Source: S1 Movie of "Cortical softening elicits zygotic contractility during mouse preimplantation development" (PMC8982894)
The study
The authors film living mouse embryos at short time intervals during the cleavage stages, measure movements by Particle Image Velocimetry (PIV) and Fourier analysis, and test what influences contractility of the cell cortex.

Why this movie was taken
It is part of the basic description of unmanipulated embryos. Four embryos are shown in a 2 x 2 layout: zygote (top left), 2-cell (top right), 4-cell (bottom left) and 8-cell (bottom right). Images are transmitted light (phase contrast), with no fluorescent marker. Coloured lines are a PIV overlay, computed between consecutive images: magenta vectors point upward, green downward. Images were taken every 5 s; the printed clock reads 0 s in the first frame and 595 s in the last. The first frame has no vectors and the last has them; with 241 frames, the sequence probably plays twice, without and then with the overlay, but this is not stated. Scale bar 20 µm.

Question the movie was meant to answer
Is contractile movement of the cells visible at each of these stages, and how do its timing and extent compare between stages?

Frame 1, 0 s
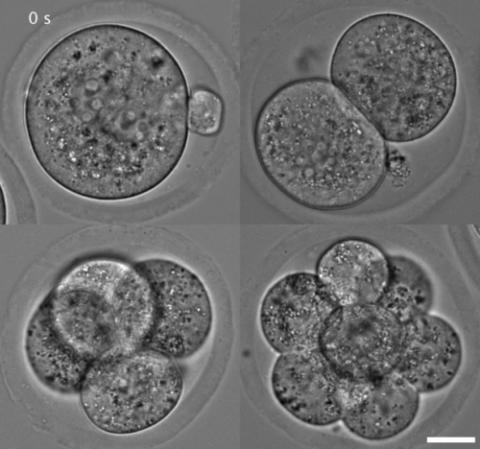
Each embryo is a closed group of cells inside its zona pellucida, dividing with little overall growth, so the blastomeres get smaller from zygote to 8-cell stage. Under each plasma membrane lies a thin actomyosin cortex: myosin II pulls on actin filaments, creating the tension that rounds the cell, while cadherin adhesion and lowered tension at contacts let neighbours spread on each other. In 8-cell mouse embryos, earlier work described waves of cortical contraction recurring about every 80 s; the cortex and nearby cytoplasm move with them. The experiment asks whether such pulses already exist in earlier stages. Without a label, displaced granules and cell outlines must report them.

For now the cells look rounded and in interphase, with no cleavage furrow evident. The zygote is nearly spherical beside a polar body, and the small round bodies near its centre are probably nucleolar precursors in the pronuclei. The 2-cell sisters meet at a broad, fairly flat contact, with a granular, probably degenerating polar body beside it. The 4-cell blastomeres overlap in depth. The 8-cell embryo has not compacted: its cells bulge separately, with deep clefts between them, so tension at free surfaces still outweighs contact spreading. One still image cannot show whether any cortex is pulsing.

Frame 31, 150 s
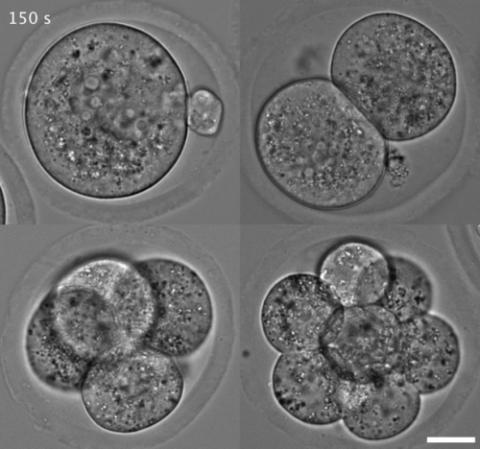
The 4-cell embryo is already pulsing, although its swings are so small that they are easily missed. The lowest blastomere rises until about 45 s, sinks until 70-75 s, rises until 110 s and sinks until about 145 s, a spacing near 70 s. Its border with the upper blastomere swings by roughly 0.7 µm but its free edge by only about 0.3 µm, so the cell seems to shorten and lengthen besides moving. The right-hand blastomere swings largely with it, the left-hand one against it. Cycles of tension in each actomyosin cortex probably drive this, though nothing here reports myosin and rocking could add.

The 8-cell blastomeres also swing by up to about 0.6 µm, less regularly, on top of slower change. The outermost, overlapping cell draws its free edge inward by about 1.2 µm, and the central blastomere turns more angular along one side, where a contact line appears; uneven tension or a slight tilt could cause either.

The zygote shifts about 0.6 µm together with its zona, so this is drift, not contraction. The 2-cell sisters move by less than 0.2 µm. No cell begins a furrow.

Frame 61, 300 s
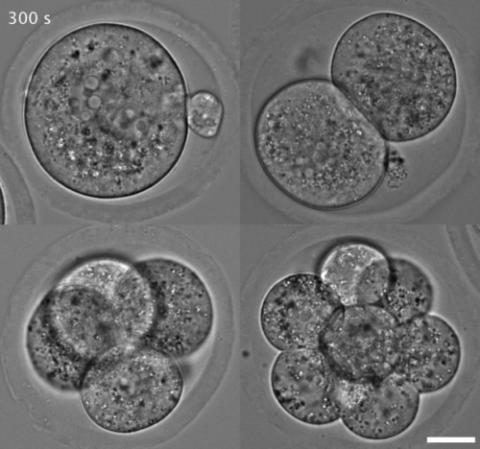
The 4-cell embryo keeps pulsing. Its lowest blastomere is highest at about 175 and 250 s and lowest at about 215 and 285 s, so it completes two more cycles at the same tempo. The left-hand neighbour's swings grow: it peaks near 230 and 295 s, falling and rising by 0.4-0.9 µm around a trough at 265 s, mostly opposite to the lowest cell. This fits cortical contraction and relaxation timed within each cell, with neighbours pushed through their contacts.

In the 8-cell embryo, smaller reversals continue over slower rearrangement. The outermost cell's free edge draws in only about 0.3 µm further, while the neighbour overlapped by it sinks about 0.7 µm. The central blastomere keeps its contact line, a little fainter. Clefts stay deep, so compaction has not begun.

The 2-cell sisters now move visibly: both slide about 0.3 µm one way by 210-220 s, then 0.4-0.5 µm back by 280 s, with smooth outlines. Because they move together, rocking of the whole embryo is likelier than a contraction within one cell. The zygote barely moves, but its polar body slips by about 0.9 µm along its surface after 75 s and changes shape slightly.

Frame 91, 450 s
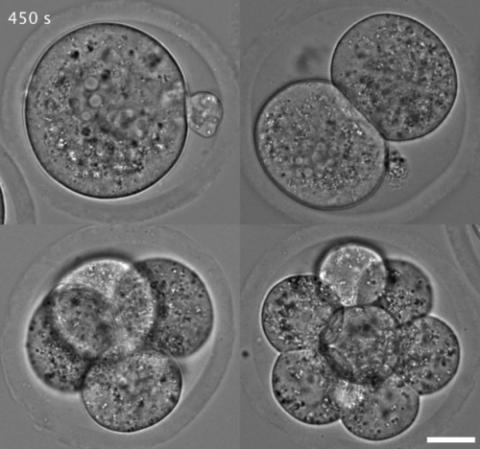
Blastomeres of the 4-cell embryo continue to pulse in opposition. The lowest cell is highest at about 320 and 390 s and lowest at 355 and 430 s, while its left-hand neighbour peaks at 360 and 430 s. The border between the lowest and upper cells again travels more than the free lower edge, so their overlap broadens and shrinks with each cycle rather than spreading steadily. Local cycles of cortical tension remain the best explanation. The right-hand cell's swings become smaller and irregular.

The 8-cell embryo adds its own reversals of a few tenths of a micrometre to slow rearrangement. The cell overlapped by the outermost one sinks about another 0.6 µm, the outermost cell narrows by less than 0.5 µm, and the central blastomere keeps its lined contact. The contact between the two left-hand cells becomes a clearer, straighter line; changing tension could do this, but so could the contact turning into focus. The clefts remain deep.

The 2-cell sisters drift together by 0.2-0.35 µm between about 340 and 440 s. The zygote keeps a smooth outline and moves under 0.2 µm, whereas its polar body tapers and gains an indented side; its own cortex may be contracting, or it may be degenerating. No cell forms a furrow.

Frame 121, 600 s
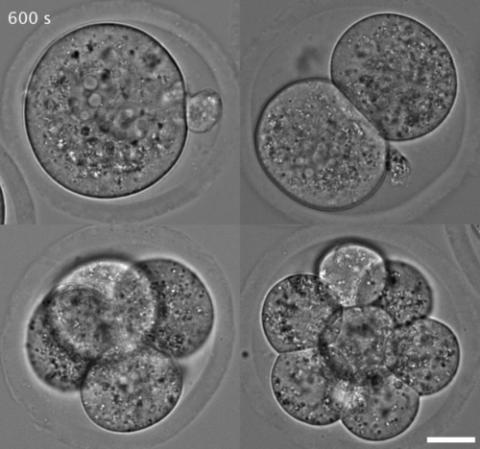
Pulsing in the 4-cell embryo persists to the end of this pass. The lowest blastomere peaks at about 470 and 545 s and dips at 505 and 590 s, while its left-hand neighbour does the reverse. This cell has thus kept a rhythm of about 73 s for the whole 10 min, which fits recurring cortical contraction better than slow remodelling.

The lower-left 8-cell blastomere also alternates, high at about 505 and 575 s and low at 470 and 540 s, and its contact with the cell above ends as a crisp, straight line. The central blastomere keeps its lined contact. The cell overlapped by the outermost one sinks a further 0.4-0.6 µm, yet deep clefts remain, so compaction has not begun.

The zygote's polar body changes most in shape: its tapered tip draws in by 2-3 µm and the indentation smooths out, leaving it rounder and more compact, while the egg keeps its smooth outline. Its bright inner granules stay in place, which argues against rotation in the image plane; cortical tension is a reasonable guess, although tilting out of focus could contribute. The lower 2-cell sister shifts by about 0.35 µm near 550-590 s. No blastomere divides.

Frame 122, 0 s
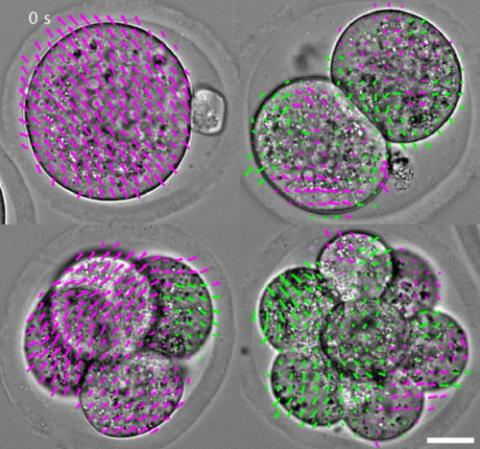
The living embryos have not snapped back to an earlier state: the clock has restarted, so the same first moments now replay with velocities drawn over them. These report about 5 s of motion, far shorter than an 80 s pulse, and their lengths seem to be scaled separately for each embryo, so direction and pattern can be compared between stages but strength cannot.

In the zygote, nearly parallel vectors of similar length span the whole cell, away from the polar body side. The egg is moving as one body by about 0.1 µm, probably by drift, rather than contracting at one patch of cortex. Most 4-cell blastomeres also move together, while the one beside the upper blastomere moves in a slightly different direction. The 2-cell sisters show mostly short, mixed vectors.

Motion is most varied in the 8-cell embryo. One outer blastomere has the longest vectors, running inward from its free surface, while the central cell moves little and the blastomere opposite moves partly the other way. Local cortical contraction could contribute, but slight rotation of the embryo could explain much of it. A single moment cannot separate these; repeated reversals, such as the lowest 4-cell blastomere's, can.

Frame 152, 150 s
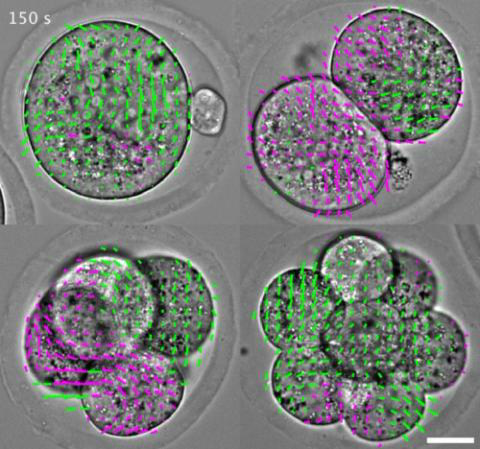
The velocities show neighbouring cells reversing on different schedules. In the 4-cell embryo, the lowest blastomere moves down at 50-70 s, up at 75-110 s, down at 115-140 s and up again by 150 s, a spacing near 70 s. The right-hand blastomere broadly follows it, while the left-hand neighbour does the opposite, down near 100 s and up near 125 s. Cortices contracting and relaxing in each cell fit this; rocking could add, but it does not explain a cell whose two edges swing by different amounts. The longest vectors here, crossing the left-hand cell's edge, are probably tracking errors.

In the 8-cell embryo, most blastomeres move up near 25 s and 125 s, which could be rocking. Near 65 s, however, the uppermost, central and right-hand cells rise while the two left-hand cells sink, and near 100 s one left-hand cell's vectors curve within it, so motion there is partly local.

The zygote's motion keeps its upward bias until about 145 s and then weakly reverses. Because its zona moved with it, drift remains the best explanation. The 2-cell sisters show short, mixed patches and almost no net movement.

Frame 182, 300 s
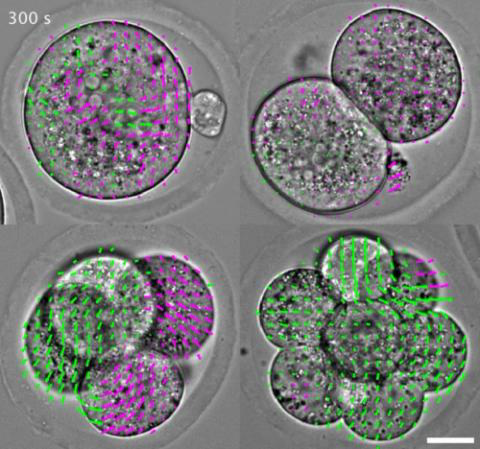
The 4-cell blastomeres keep reversing with a pulse-like tempo. The lowest blastomere moves up near 150-165 s, down until about 215 s, up near 225-245 s, down until 285 s and up again by 300 s. The right-hand cell moves down near 175 s, up at 200-225 s, down near 250 s and up by 300 s, so similar phases recur about 75-100 s apart. Their left-hand neighbour is often out of step: at 300 s it moves down while the other two outer cells move up. Rocking could produce opposite motion on opposite sides, but near 225 s the left-hand cell's vectors diverge within it, which suggests local deformation, probably actomyosin-driven.

In the 8-cell embryo, partly shared upward motion near 200 s could be rocking. By 225 s, however, the two left-hand neighbours move toward each other, which neither rigid drift nor simple rotation explains. The longest vectors crossing cell edges remain doubtful.

The 2-cell sisters make a slow shared swing: after sliding one way until 205-220 s they return by 0.4-0.5 µm, most strongly at 255-280 s. They move as a pair, so rocking is likelier than a local contraction. Zygote vectors are patchy, with cytoplasm and periphery disagreeing near 250 s, but its net movement is only about 0.1 µm.

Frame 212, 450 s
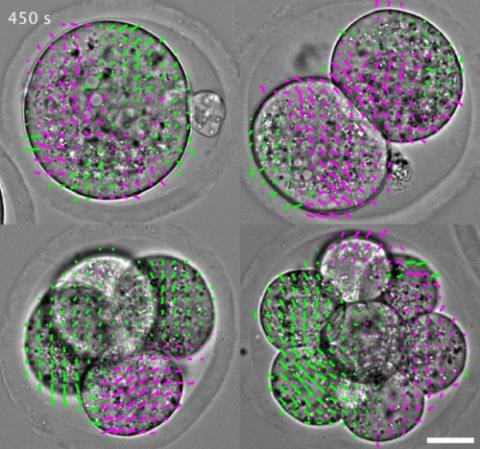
The 4-cell embryo gives strong evidence of periodic movement. Its lowest blastomere moves up at 300, 375 and 450 s and down in between, repeating about every 75 s, as its earlier swings did. Its left-hand neighbour moves down at those same three times and up near 350 and 425 s, nearly in antiphase. Rocking could produce this opposition, but the right-hand cell becomes weak and irregular instead of keeping a fixed relation to the other two, as a rocking body would require. Separately timed cycles of cortical contraction and relaxation are probably involved.

The 8-cell embryo reverses at a similar tempo, partly in common: most cells sink near 310-325 s, rise near 350 s and sink near 400 s. Local motion is mixed in. At 400 s vectors curve around the upper-left blastomere, which may be rotating or deforming. That cell and the one below it then move up together at 425 s and down at 450 s, while the right-hand cells move weakly the opposite way.

The 2-cell sisters move together and slowly, mostly down from about 340 to 440 s and back up by 450 s, a far longer swing than the 4-cell pulse. The zygote moves up almost as a whole at 350 s and then shows opposing patches, but its displacement stays below 0.2 µm.

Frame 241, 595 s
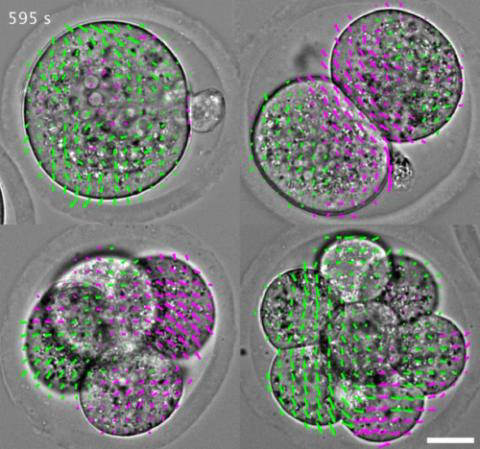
The 4-cell embryo sustains its pulsing to the end. Its lowest blastomere moves up at 450 and 525 s and weakly at 595 s, and down in between, while its left-hand neighbour does the reverse, keeping the roughly 75 s spacing. The right-hand cell, in step with the lowest one during the first 150 s, is now nearly opposite to it, down at 545 s and strongly up at 595 s. Rigid rocking cannot change that relation, so cortical actomyosin cycles timed within each cell are the likelier cause.

The lower-left 8-cell blastomere keeps a similar tempo, down at 450, 525 (weakly) and 595 s and up between. At 475 and 570 s both left-hand cells rise as right-hand cells descend; the left-hand pair and the right-hand group move as two loosely coupled units, though rotation may be mixed in.

The 2-cell sisters both move down at 570 s, the lower by about 0.35 µm overall and the upper by much less. Zygote vectors alternate, but the egg shifts by only about 0.2 µm in all. Pulsing is therefore clearest at the 4-cell stage and present but less regular at the 8-cell stage; the 2-cell sisters swing slowly together, and the zygote shows no cycle. No blastomere divides or compacts.

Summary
Blastomeres carry a thin actomyosin cortex beneath the membrane; myosin II tension rounds them, while cadherin contacts couple neighbours. When cortical tension rises and falls, outlines and granules should move and return, the only readout in these unlabelled embryos. The lowest 4-cell blastomere does this throughout both passes (0-600 s), about every 73 s: its border with the upper cell swings roughly 0.7 µm and its free edge about 0.3 µm. Its left-hand neighbour runs opposite, and the right-hand cell slips from in step (0-150 s) to nearly opposite (450-600 s). The 8-cell blastomeres also reverse, typically by 0.3-0.6 µm and less regularly.

Slower changes are superimposed. The outermost 8-cell blastomere draws its edge in by about 1.2 µm by 150 s, the cell beneath it sinks about 2 µm by 600 s (partly drift), and a contact between two other cells sharpens. The zygote drifts with its zona until 150 s, and the 2-cell sisters swing slowly together. No cell divides or compacts. Cortical contraction probably drives the local reversals, mixed with rocking and drift.

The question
The movie answers this largely for these four embryos. Pulse-like movement is clear at the 4-cell stage from the start, with a period of 70-75 s in three cells and about 95 s in the right-hand one. At the 8-cell stage it is present but irregular, roughly 65-90 s in most cells, some of it shared between cells; this is close to the 80 s reported earlier. After removing any shared shift and turn, each 4-cell blastomere still swings by 0.3-0.6 µm, so rocking alone is not enough. The 2-cell sisters move 0.2-0.5 µm as a pair over about 150 s, which could be rocking or a slow cycle. The zygote moves under 0.2 µm per 150 s after its initial drift, with no cycle. The drawn vectors look similar in all four because their lengths seem to be scaled within each embryo. Phosphorylated myosin II rises from the 2- to the 8-cell stage in other work (PMC10226985), which fits stronger movement later. One embryo per stage and no myosin label still prevent a firm comparison or proof of cause.

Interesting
1. Neighbouring 4-cell blastomeres move nearly in antiphase (lowest and left-hand cells, 0-600 s), yet the right-hand cell changes its phase. Each cell may keep its own clock while pushing its neighbours through contacts. I am confident of the pattern, unsure of the cause. Separating the blastomeres, or cross-correlating cortical myosin between cells, would test this.

2. The zygote's polar body tapers and indents by 450 s, then its tip draws in by 2-3 µm by 600 s, while the egg's outline stays smooth. A small cell may keep an active cortex, although tilting could contribute. I am fairly sure of the shape change only. Three-dimensional membrane imaging, with a myosin inhibitor and a viability dye, would help.

3. The 8-cell embryo moves as two loosely coupled units: the two left-hand cells move up and down together, almost independently of the other blastomeres (for example at 65, 425 and 475 s). Stronger adhesion between those two, or one cell pushing the other, might explain it. I am moderately confident of the grouping. Imaging E-cadherin and myosin together, then weakening adhesion, would test it.

